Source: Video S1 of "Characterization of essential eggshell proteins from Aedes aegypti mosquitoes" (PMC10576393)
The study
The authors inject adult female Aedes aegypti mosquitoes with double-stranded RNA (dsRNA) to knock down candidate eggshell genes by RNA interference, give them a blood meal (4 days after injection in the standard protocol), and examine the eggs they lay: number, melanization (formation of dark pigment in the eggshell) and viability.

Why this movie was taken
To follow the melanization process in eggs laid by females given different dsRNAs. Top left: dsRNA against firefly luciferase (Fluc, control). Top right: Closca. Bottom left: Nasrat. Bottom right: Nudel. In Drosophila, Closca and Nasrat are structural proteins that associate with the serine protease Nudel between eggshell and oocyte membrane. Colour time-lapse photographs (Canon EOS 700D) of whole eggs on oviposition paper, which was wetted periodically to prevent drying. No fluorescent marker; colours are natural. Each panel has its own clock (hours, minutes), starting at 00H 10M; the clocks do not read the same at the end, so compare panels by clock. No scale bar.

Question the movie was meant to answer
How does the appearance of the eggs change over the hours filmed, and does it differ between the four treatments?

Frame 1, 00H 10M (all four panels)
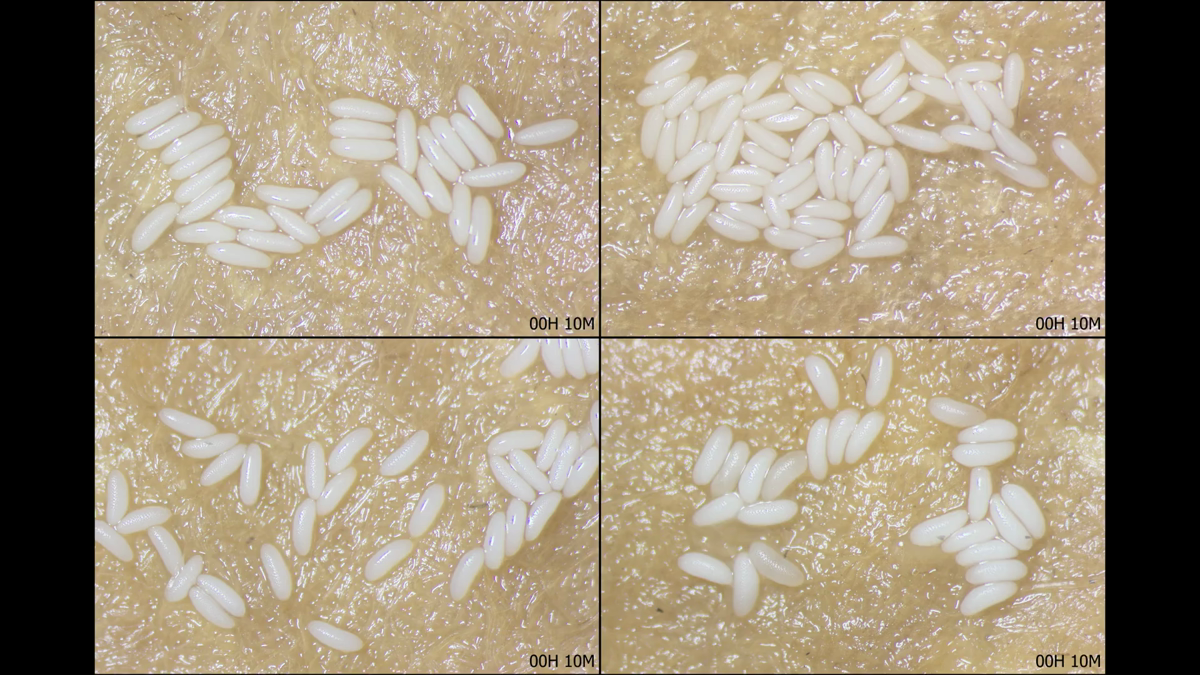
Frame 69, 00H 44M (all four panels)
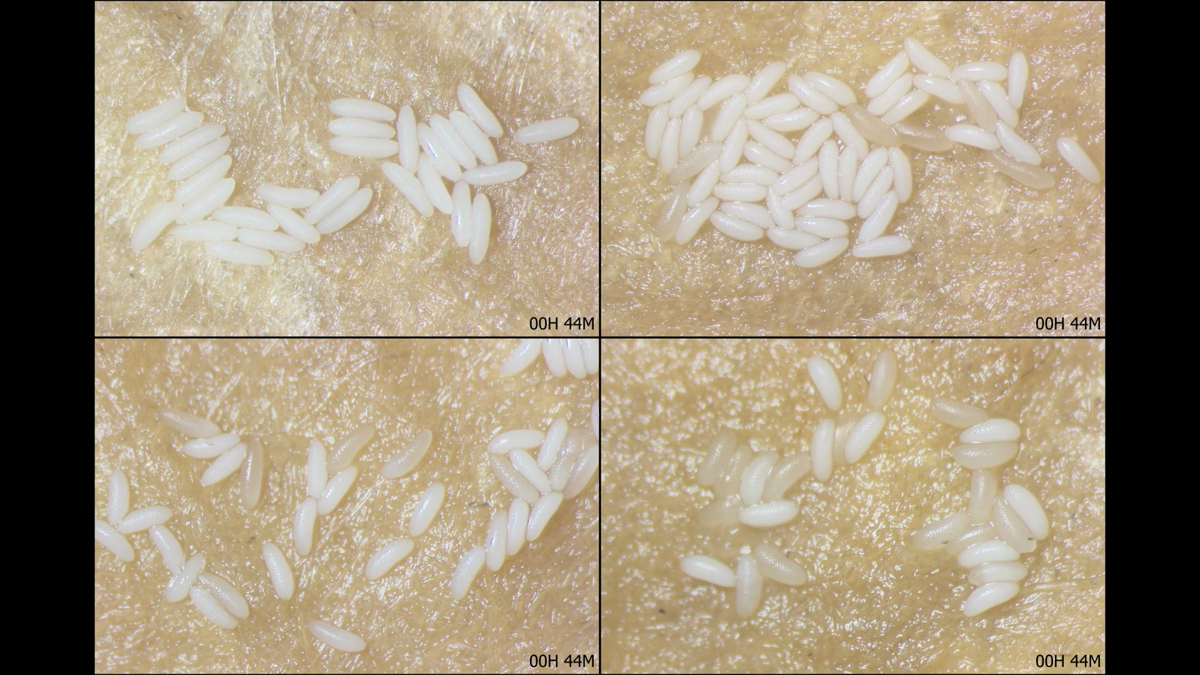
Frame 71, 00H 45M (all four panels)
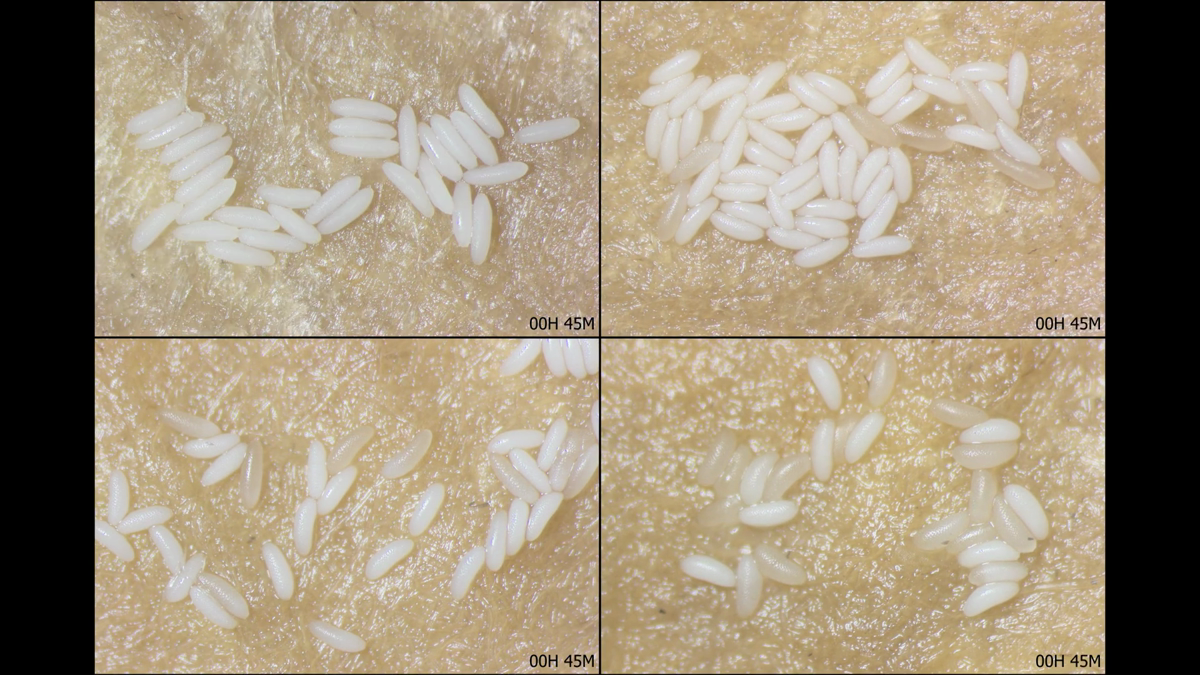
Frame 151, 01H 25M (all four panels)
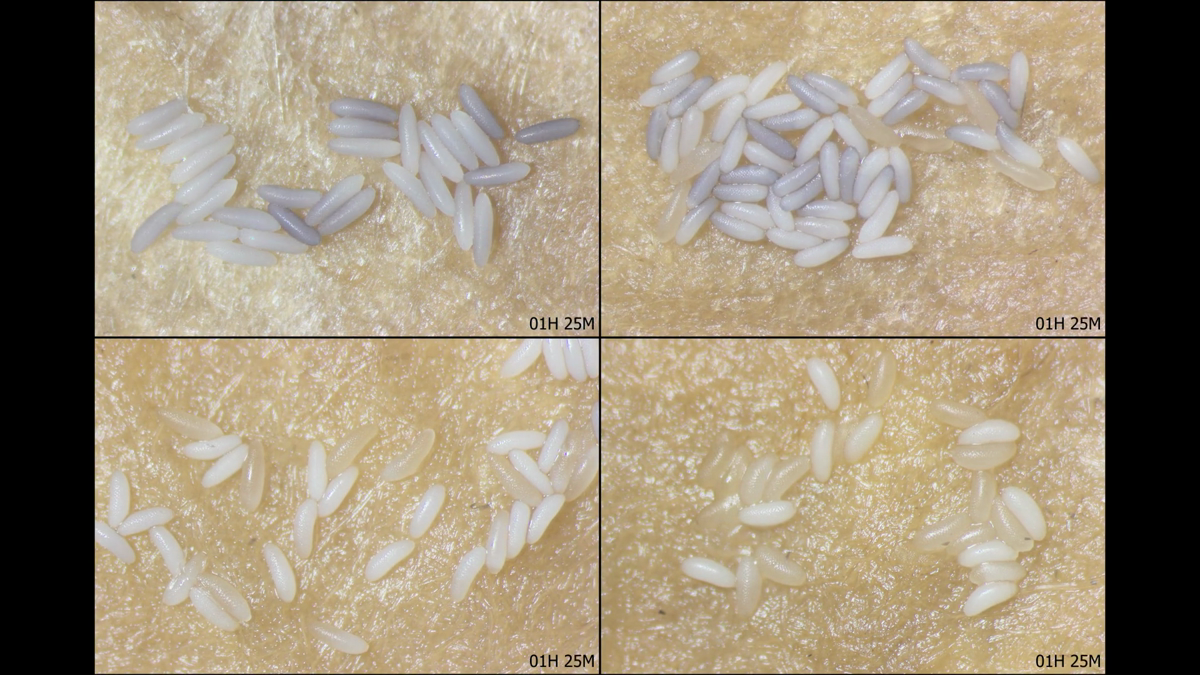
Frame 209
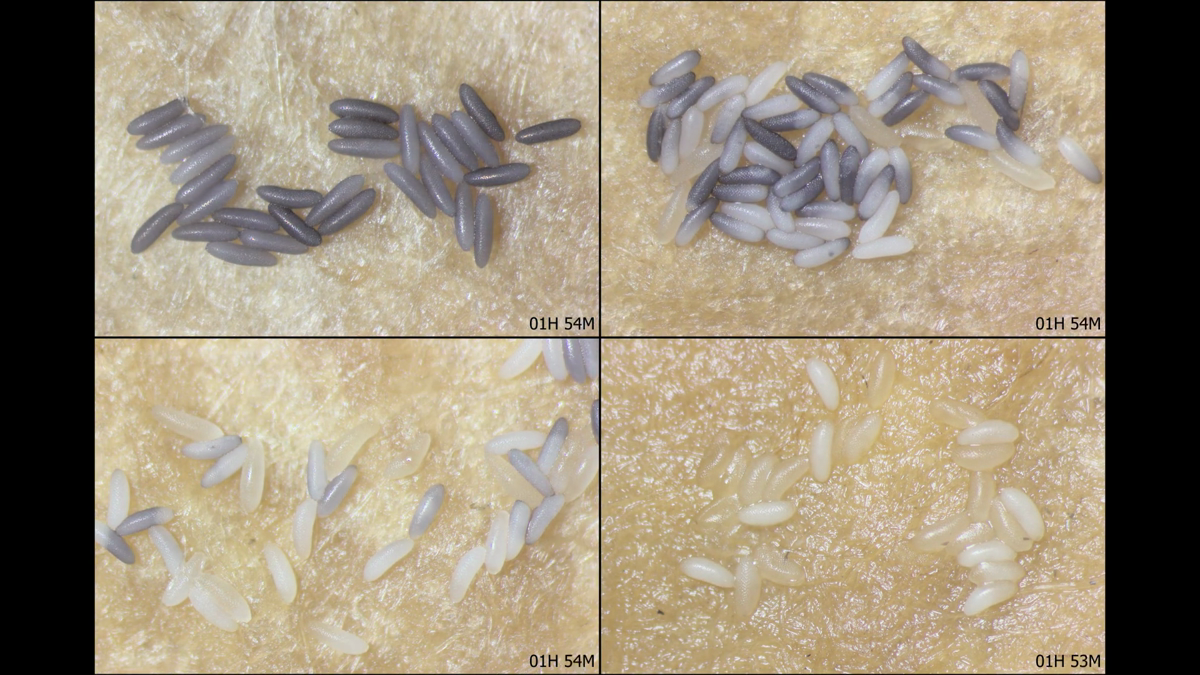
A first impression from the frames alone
Early loss of opacity predicts failure to melanize. Eggs in the knockdown panels turn translucent from about 20 to 45 min, before any control egg greys. Clearly translucent eggs stay unpigmented afterwards, while the eggs that pigment were still opaque at 1 h 25 min. Control eggs stay opaque. In Drosophila these proteins are needed for vitelline envelope cross-linking. Inference: a failed barrier may lose or dilute enzyme or substrate, or both defects may come from one upstream failure.

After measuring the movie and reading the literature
Knockdown eggs that clear early stay unpigmented
In this one movie, 0 of 31 knockdown mosquito eggs that had turned see-through by 85 minutes later became dark, but 18 eggs that were still white then also failed, so early clearing marks a failed egg without being shown to cause the failure.

The cause is untested: no egg in this movie was followed with dye or enzyme assay, my swelling measurement was inconclusive, and no second movie exists. What follows is an association in one movie.

Freshly laid Aedes eggs are white and darken within hours. All 29 control eggs did so, none clearing, with greying at 73-88 min. In the knockdown panels some eggs instead turn see-through, so the paper shows through them. I tracked single eggs, reading opacity from the blue/red ratio and pigment from darkness. Of 31 eggs clear at 85 min, 0 later pigmented, against 10.6 expected (permutation p=5e-5); at 45 min, before any control egg greyed, 0 of 23. One Closca egg scored dark only because its region touched a neighbour; counted as scored it makes 1/31. The effect rests on Closca (0/6) and Nasrat (0/9). Nudel (0/16) agrees but only 2 of its 24 eggs pigmented at all.

The first reader's observation is therefore confirmed, with limits. Clearing starts earlier than stated in some eggs (10 min in Nudel). It is insensitive: 18 eggs still opaque at 85 min also failed. It is specific only when early and marked: Nudel egg 12 had partly cleared before it pigmented, and at least 6 Nasrat and both Nudel pigmented eggs lose opacity later. Opacity at 45 min does not predict how dark an egg becomes.

On mechanism, the source paper reports dye entry into about 95% of knockdown follicles and, separately, failed melanization. A protease inhibitor blocks melanization at 0 but not 10 min, which suggests an early activation step, though late inhibitor may just not enter. Together with eggs that fail while white, this favours one upstream shell failure producing both defects (about 55%) over clearing causing pigment loss (about 25%). Normal early eggs also pass water and still darken, and leaky EOF1 follicles can melanize prematurely, so leakage alone is not a sufficient account. The Closca panel pigments far more than the paper's average, so it may be a mild case.

The paper's Fig 6A shows see-through and white follicles that both fail, without comment. Figs 4, 5, 9, 11 and Tables S5, S6 were not opened. In flies, Nudel, Closca and their partners are needed for vitelline membrane cross-linking. What is left as new is the single-egg pairing and its order in time, a modest extension of a known pair of defects. Decisive test: dye entry, opacity and pigment in the same eggs, from several mothers.

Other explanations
1. Leak or dilution: clearing (barrier failure) causes pigment loss. For: early clearing comes first, 0/31 pigment. Against: 18 eggs fail while still opaque at 85 min, though an invisible leak is not excluded; Nudel egg 12 partly cleared, then pigmented. Clear eggs stay clear beside darkening ones, which shows only that neighbours do not rescue them. About 25%.
2. Pigment or tanning protects from clearing (reverse). For: could contribute to late clearing. Against: cannot explain clearing before any egg greys; at least 6 Nasrat and both Nudel pigmented eggs also lose opacity. About 10%.
3. Wetting, film or exposure artefact. For: panels are re-wetted and gloss changes. Against: adjacent eggs in the same film diverge; 0/29 control eggs clear; the ratio is largely exposure-independent. Below 5%.
4. Damage, unfertilized eggs, or different laying age or mother. For: eggs in a panel may come from few females and clear eggs are partly clustered. Not testable here. About 5%.

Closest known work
Nearest: PMC10576393 (source, opened): same three knockdowns, melanization failure and dye permeability per population. Left as new: per-egg association and timing of opacity loss.
PMC6324781 (EOF1, Aedes, passages opened): shell knockdown, raised dye entry and altered melanization, but follicles partly melanize prematurely, so leakiness can accompany pigment; this counts against a simple leak rule.
PMC10697589 (Drosophila drop-dead, passages opened): states Nudel, Closca, Fs(1)ph and Fs(1)N mutations disrupt vitelline membrane cross-linking; drd eggs are dye-permeable. No pigment link.
PMC5679640 (passages opened): normal early mosquito eggshell is transparent and freely crossed by water, yet darkens; so water passage alone does not block pigment.
PMC8716798 (not opened, listing): yellow-y in Aedes albopictus egg melanization.

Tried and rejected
Within-egg test (does the end that stays opaque pigment?): rank correlation negative in 13/18 Closca, 4/6 Nasrat, 1/2 Nudel graded eggs; some end points fall on paper and early greying contaminates the ratio: inconclusive, no support claimed. Swelling: widths of 16 eggs changed inconsistently, and the method failed on touching or very clear eggs; Nasrat egg 11 looks enlarged by eye, no claim. Opacity at 45 min as a graded predictor: no correlation. 'Pigmenting eggs hold opacity until pigment starts': dropped, because Nudel egg 12 contradicts it. A check failed on a library argument; a check printed nothing. Outlines by one unblinded observer; eggs share panels, so p values overstate independence.

